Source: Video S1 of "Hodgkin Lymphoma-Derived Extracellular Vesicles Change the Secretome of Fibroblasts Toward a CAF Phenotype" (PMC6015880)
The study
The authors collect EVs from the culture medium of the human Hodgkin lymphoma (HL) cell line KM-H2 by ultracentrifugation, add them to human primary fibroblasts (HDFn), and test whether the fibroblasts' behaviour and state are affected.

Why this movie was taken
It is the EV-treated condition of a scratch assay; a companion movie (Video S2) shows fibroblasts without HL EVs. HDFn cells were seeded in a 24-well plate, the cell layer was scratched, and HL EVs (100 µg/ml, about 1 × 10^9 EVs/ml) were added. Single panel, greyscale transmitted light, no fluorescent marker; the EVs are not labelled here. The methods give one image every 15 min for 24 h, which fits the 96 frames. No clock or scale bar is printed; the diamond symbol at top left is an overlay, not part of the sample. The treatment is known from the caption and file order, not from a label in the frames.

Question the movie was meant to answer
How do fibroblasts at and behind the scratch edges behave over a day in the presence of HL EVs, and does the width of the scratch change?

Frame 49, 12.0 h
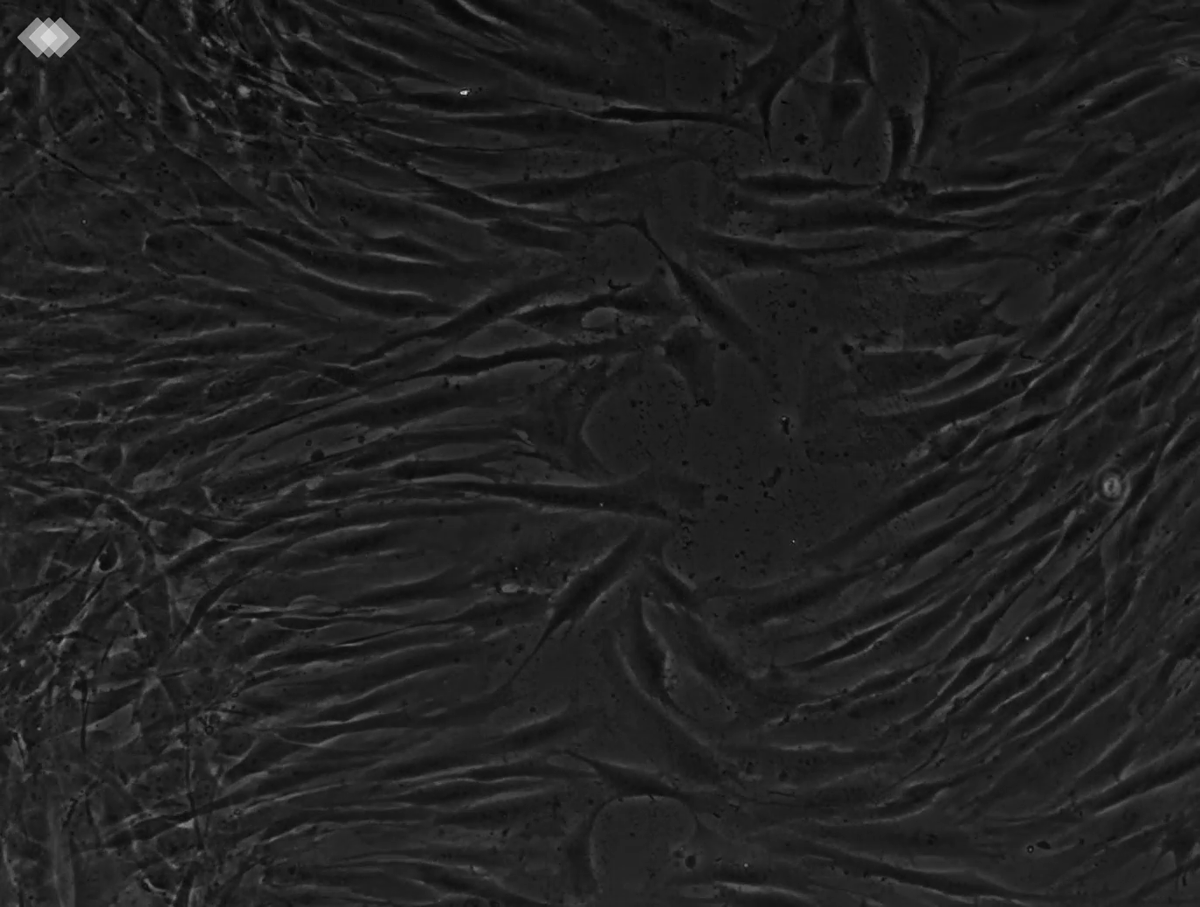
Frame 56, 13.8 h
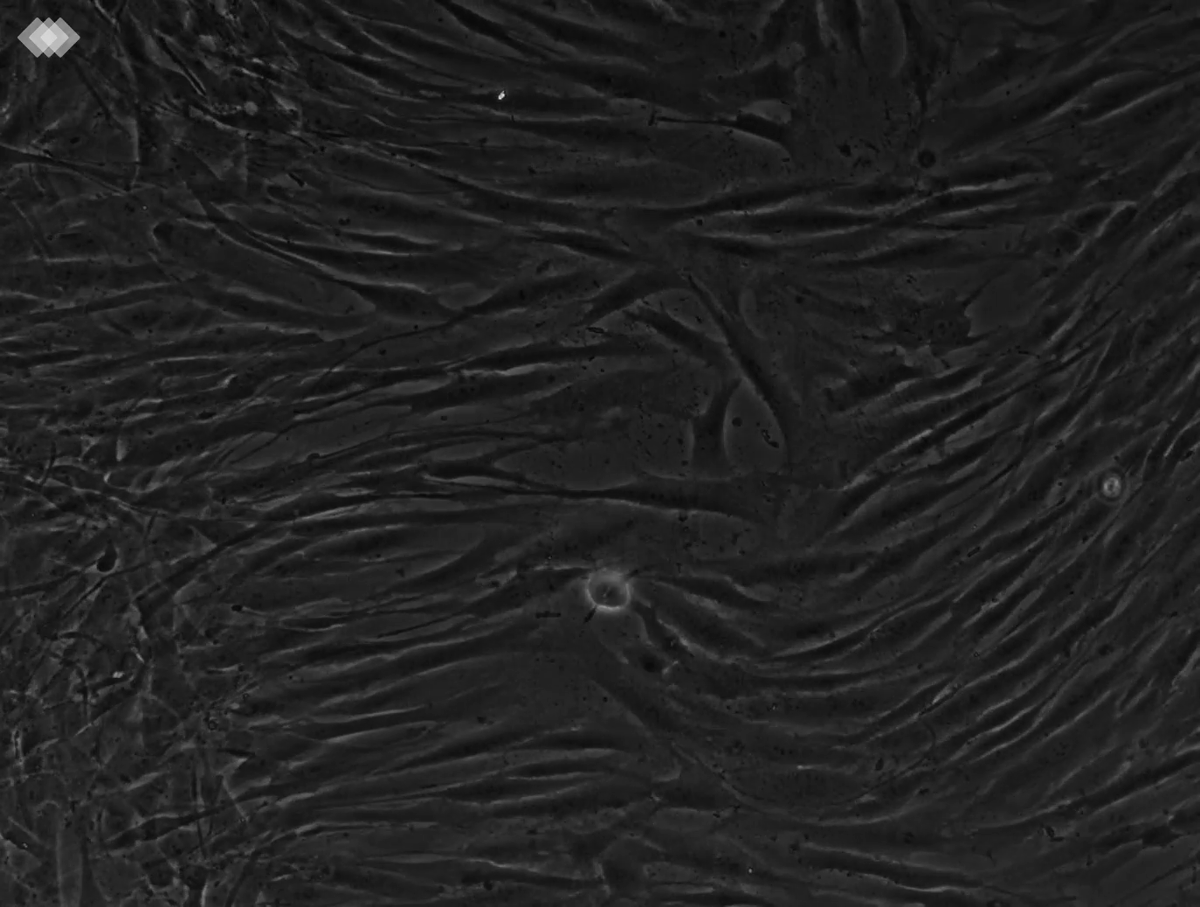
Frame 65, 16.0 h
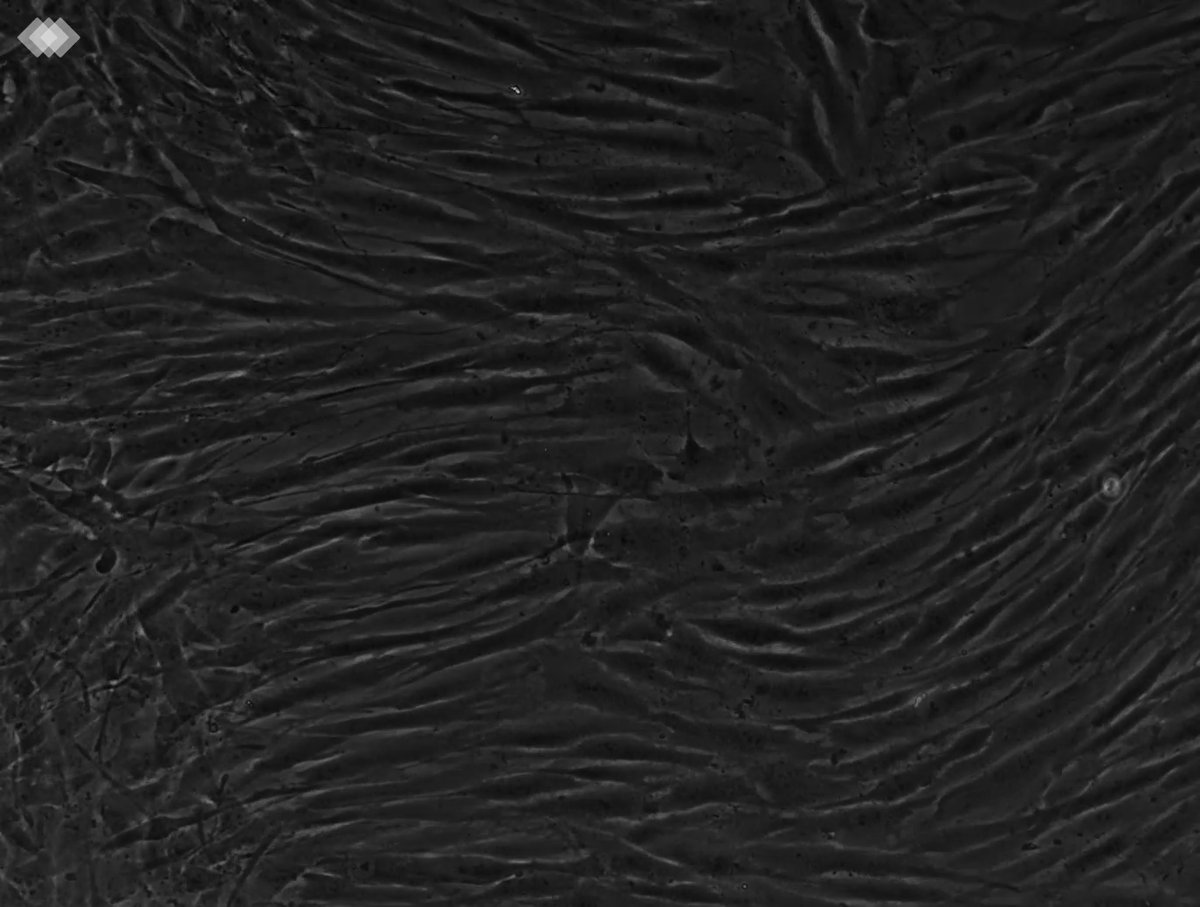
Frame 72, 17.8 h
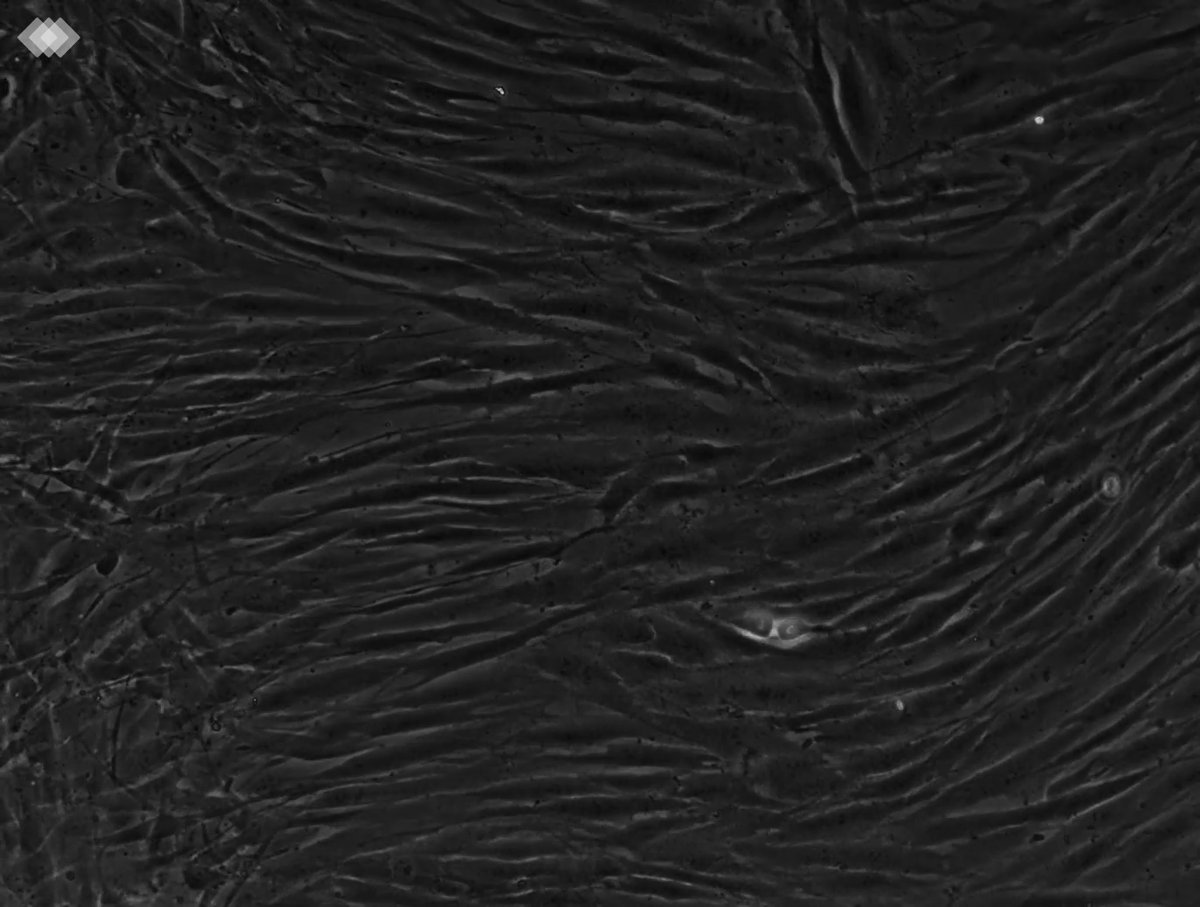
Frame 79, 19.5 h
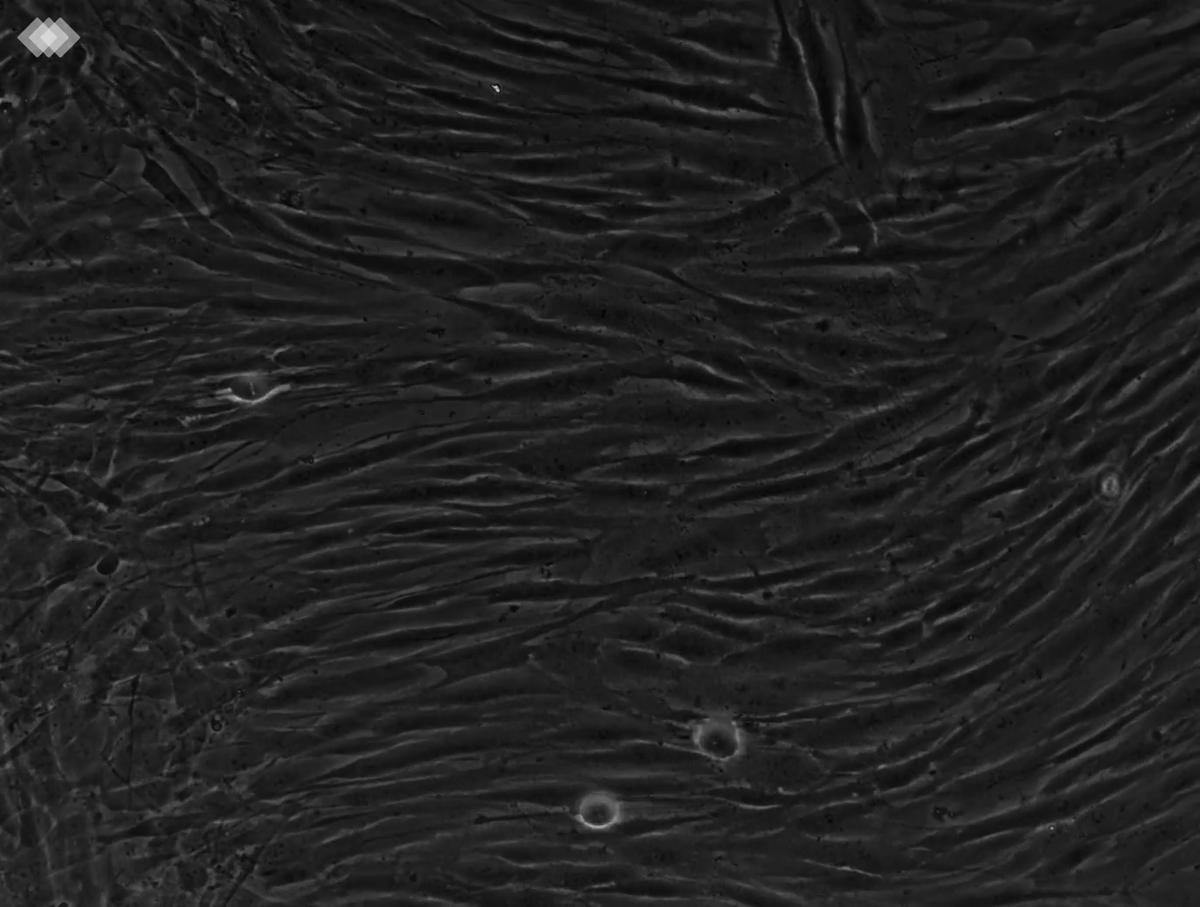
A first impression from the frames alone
Division seems to come in two waves, with a trough around closure. Frames show: several rounded or paired cells are present in most sampled frames from about 6 to 10.8 h. From 11.5 to 16.2 h the sheets show none or one at a time (none at 11.5, 12.0, 12.8, 14.2, 15.5, 16.0 and 16.2 h; one at 13.5, 13.8 and 14.8 h). Rounding becomes frequent again from about 18 h, with clusters near 20.5 and 23.2 h. The notes record each division but not this lull. Established: cells already in S or G2 can divide early, while fibroblasts stimulated out of G0/G1 need most of a day to reach mitosis. Inference: the first wave may be pre-committed cells. The second may be cells that entered the cycle after scratching, medium change or EV addition, or daughters of the first wave dividing again. If so, 'division persists after closure' is really a second cohort.

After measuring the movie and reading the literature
Scratched fibroblasts divide in two waves
In one film, fibroblasts closing a scratch divide in two bursts with almost none between (24, 3 and 30 divisions); only the late burst also appears in the vesicle-free film, where it is seen mainly among cells that have moved into the still-open wound.

What is missing first: no cell-cycle marker, no medium-only control, no full lineages, and one field per condition. Cause is therefore inferred.

Dividing fibroblasts round up and brighten. Scoring candidates from every frame of the EV movie gave 63 sure divisions: 6 in the first 5 h, 24 at 5.2-11 h, 3 at 11.2-17 h and 30 afterwards. A six-hour gap this empty is unlikely at a steady rate per covered area (P below 0.001, corrected for choosing the window), though a four-hour window alone is not decisive. Weak candidates and whole frames revealed no missed divisions. The first reader's lull is real in this field.

The two bursts differ in place. Early divisions are spread evenly: 12 of 24 lie in the margins. Late ones are mainly in the former wound, 25 of 30, and the margins hold fewer than their area predicts (P = 0.02); the margins alone show no clear second wave.

In the EV-free movie 20 of 32 sure divisions come late, 15 of them in the wound interior, while the wound is still open. So the late rise needs neither vesicles nor closure. This movie has no clear early wave or lull: its margins are flat, its scan tests are not significant, and uncertain events weaken the contrast between margin and interior.

Are late cells daughters of early ones? Probably not mainly. One late cell is visible undivided for almost 12 h; late sites trace back no closer to early divisions than random points (3 of 30 within 40 px, against 14% by chance). Two trackers agree for 26 of 30. At least one case stays ambiguous.

The simplest account is that cells already cycling divide first, and cells that move into free space resume the cycle and divide from about 17 h. Fresh medium may contribute. A vesicle-driven early wave rests on 24 against 5 divisions, which fades when uncertain events are included or only the interior is compared (P = 0.02, 0.10, 0.13).

The paper measures wound width and XTT at 1 h, 4 h and 2.5 days, and never times divisions. The nearest result I opened is a fly wing wound, where division is suppressed and then bursts in synchrony; restimulated keratinocytes and fibroblasts also divide late. What is left as new is modest: the hours and positions of these divisions in two films.

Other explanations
1. Second wave = daughters of the first: about 8% as main source. Against: proximity at chance; 1 of 1 clearly resolved nucleus undivided for 11.75 h; onset gap about 12 h. Not excluded: three other tracked cells are less secure; (928,624) at frame 76 tracks to 10 px from a frame-37 division; forward strips pass near round cells at frames 75 and 82. Full lineages could not be run.
2. Closure or crowding stops division: about 7%. Against: 25 interior divisions after closure in main; late rise in S2 with an open wound. For a density effect: late divisions are sparse in main margins.
3. Early wave specific to EVs: about 12%. For: 24 against 5 sure, P = 0.02 per covered area-time. Against: with maybes 29 against 10, P = 0.10; interior only 12 against 1, P = 0.13; whole time curves do not differ, KS P = 0.19; one field each, different density.
4. Serum or medium addition gives the second cohort everywhere: about 10%. For: Methods say EVs or medium were added. Against: late divisions favour the interior in main.
5. Chance or local clustering: about 6%. Early divisions are spread across the field (5,7,2,2,8 in five x bins), but the scan test assumes independence.
6. Missed mitoses or focus artefact in main: about 2%.

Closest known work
Nearest: PMC11419669 (passages opened): wounding fly pupal wing epithelium first suppresses division, then gives a synchronised burst at about 100 min, starting several cells back from the edge. Same: wound-timed trough and burst. Differs: fly epithelium in vivo, minutes not hours, one burst, placed behind the edge.
PMC6131553 (passages opened): starved keratinocytes given serum migrate, then divide at 25-30 h. Same: delayed cohort. Differs: no wound, no early wave.
PMC3924601 (passages opened): restimulated human fibroblasts, S phase scored at 20-24 h and G2/M at 28-32 h. Same: delayed re-entry. Differs: no scratch, later.
PMC6203201 (passages opened): quiescent and proliferating fibroblasts in wound assays; no mitosis timing in the passages read. PMC2241669 (passages opened): nothing useful. PMC4208362: abstract opening only.
Left as new: hourly timing and position of divisions in scratched human fibroblasts, two bursts in one field and a late interior rise in two. Ten title-and-abstract searches found no such count.

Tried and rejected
Lull caused by closure: rejected (S2 late rise with open wound; 25 interior divisions after main closed). 'Whole-field' second wave: narrowed to the interior after a check. My earlier statement that the late wave reflects time or fresh medium, unrelated to place: withdrawn after checks. Two waves in S2: not claimed (scan P 0.11-0.43). Different time curves between movies: not claimed (KS P = 0.19). Forward-back return error of flow (0-2 px): consistency only, replaced by a second tracker, which also shares the same images. Some flow tracks ran into empty gap.

